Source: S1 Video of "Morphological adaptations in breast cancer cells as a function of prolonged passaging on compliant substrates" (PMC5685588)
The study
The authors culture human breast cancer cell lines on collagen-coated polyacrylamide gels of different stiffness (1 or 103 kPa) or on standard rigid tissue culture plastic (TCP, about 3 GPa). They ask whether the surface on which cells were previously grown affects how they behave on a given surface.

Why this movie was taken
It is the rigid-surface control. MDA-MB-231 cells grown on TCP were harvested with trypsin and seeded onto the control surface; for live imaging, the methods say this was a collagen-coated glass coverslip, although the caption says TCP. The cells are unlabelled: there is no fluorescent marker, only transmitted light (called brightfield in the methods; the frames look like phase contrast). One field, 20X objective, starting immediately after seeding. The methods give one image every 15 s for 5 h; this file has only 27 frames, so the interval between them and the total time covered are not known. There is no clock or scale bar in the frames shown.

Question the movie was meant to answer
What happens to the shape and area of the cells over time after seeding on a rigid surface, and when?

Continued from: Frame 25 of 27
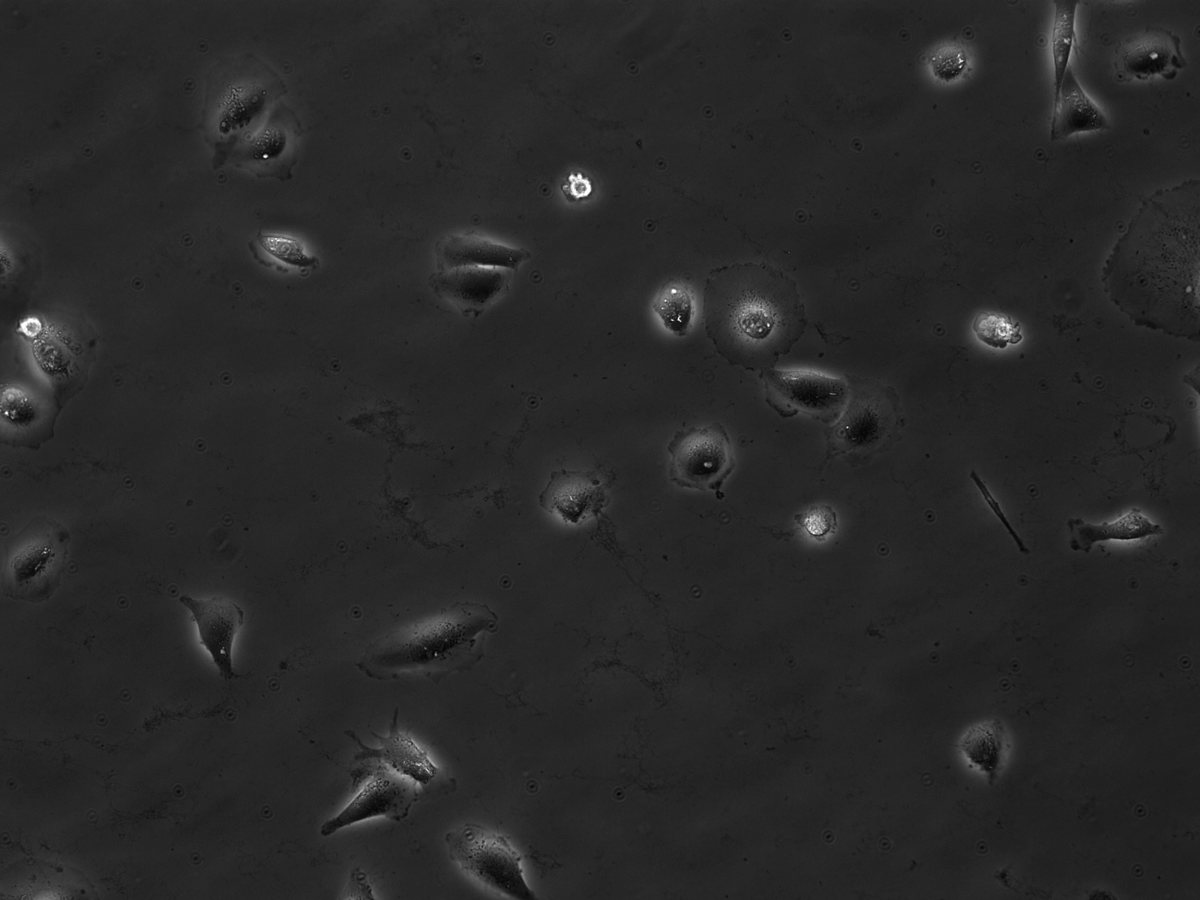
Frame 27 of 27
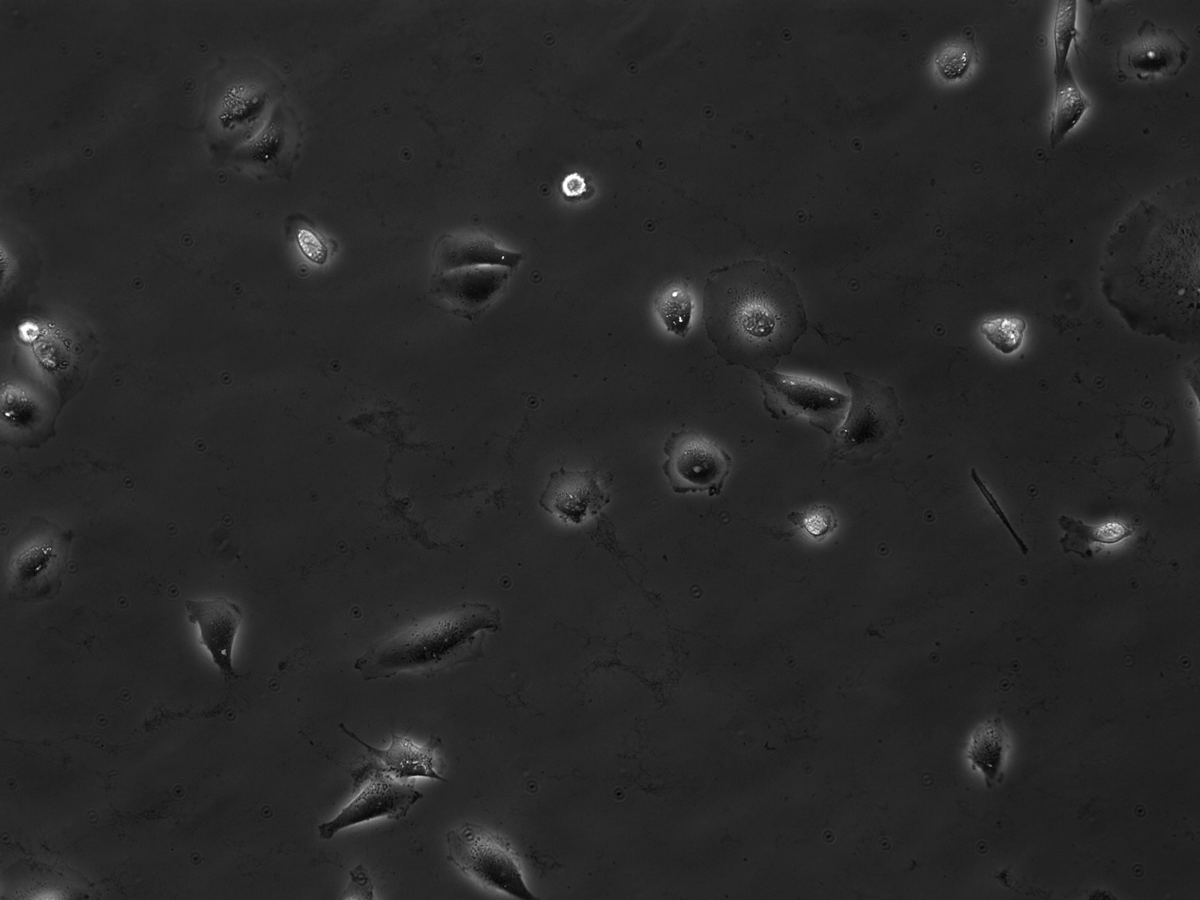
The cells end the movie still remodelling, with little net gain in spread area. The lone cell below the upper-left pair shows how brief polarity can be: it gathered its spindle into a compact body, then narrowed along a new, steeper axis with lamella at its upper end. Any direction set by its old tail adhesion was therefore short-lived, although the cell has shifted about two rounded-cell widths from where it landed.

The late arrival kept its broad lamella in front while its rear shortened and its body thickened, consistent with myosin-driven rear release. The lower cell of the upper-right pair withdrew a corner and narrowed, whereas the smooth oval beside the discs regained pointed ends. Opposite changes in the same interval suggest local adhesion and contraction, rather than a shared signal.

The disc right of centre and the right-edge disc held, but the disc below drew a corner up along its oval neighbour and is now angular, so a long-lived disc can still be reshaped where it meets another cell. The small bright cell at right has broadened further and its lobes have smoothed. The upper-centre round cell swelled a large bleb and drew it back without respreading; its viability is uncertain. On this rigid surface, most cells spread early and asynchronously, then diverged into discs, spindles and repeatedly reshaping cells.

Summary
Trypsin-released MDA-MB-231 cells rebuild attachments to collagen and convert a round shape into a spread one. Actin polymerisation probably pushes the edge out, adhesions hold it, and myosin contraction pulls against them. On a rigid surface, strong adhesions should let protrusion win, but here contraction kept competing. In other fibroblast and cancer lines, spreading has a fast phase, then a slow one, and can be radial or by several short lamellae with concave edges between them (PMC6310885); both forms appear here.

Cells were compact in frame 1. By frames 3–5 many had extended a lamella around a still-thick body, and body flattening became widespread by frame 9. By frame 13 the population had diverged into discs, angular cells and long cells. From frames 13–27 cells mainly remodelled: tails formed and released, some cells moved, and late starters flattened, including the second cell of the upper-centre pair between frames 19 and 21. The lone cell below the upper-left pair repeatedly spread, contracted and chose new axes.

Spreading was reversible. The small upper-centre cell had a wide lamella in frames 4–9, kept only a ruffled rim by frame 13, and was round and blebbing from about frame 17 to the end, perhaps through weak adhesion or dying; no division was seen.

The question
The movie answers this partly. Shape is clear: cells go from round (frame 1) to lamella-ringed (frame 5), then flat, with many elongated or angular by frame 13 and some still compact at frame 27. The area of bright, thick cell body in the field falls by about 60% by frame 9 and 80% by frame 17, then changes little. Spread area rises most between frames 1 and 13; later changes are mainly redistribution, although late starters still gain area and the discs creep outward. The lower-middle cell shows the sequence well: round in frame 1, skirted in frame 5 with about four-fifths of its final area, lengthened by frame 13 and narrower by frame 27.

Real times cannot be given, because the frame interval is unknown; if the 27 frames sampled the stated 5 h evenly, they would be 11–12 min apart. Some cells leave or are cut by the edge. In the study's companion movies, cells from TCP stay largely round and cluster on a 1 kPa gel, and on a 103 kPa gel clear flattening comes later in frame count. This fits a stiffness effect, but the frame intervals may differ, so it is not proof.

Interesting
First, touching partners spread at different times. In the upper-centre pair, one is flat and one round in frame 13, yet both are flat in frame 21. The late cell still put out a lamella ring before its body flattened. This suggests cell-intrinsic readiness, such as cell-cycle stage or trypsin damage, or one cell sitting on the other. I am sure of the delay, not its cause. Cell-cycle reporters, gentler detachment and confocal side views could test it.

Second, the disc right of centre stayed nearly radial from frames 5–27 while others polarised, and about doubled its area between frames 5 and 21. Its contractility or Rho/Rac balance may differ, or it may be polyploid. The shape is clear; the cause is a guess. DNA staining, actin and adhesion imaging, and myosin or ROCK inhibition would help. The disc below it is less stable, becoming angular beside its neighbour by frame 27.

Third, the small dumbbell body became a spindle by frame 5 and then thinned into a rod about twice as long. It may be an enucleate fragment that can still polarise, or a small cell. Its identity is uncertain; nuclear and membrane dyes would settle it.

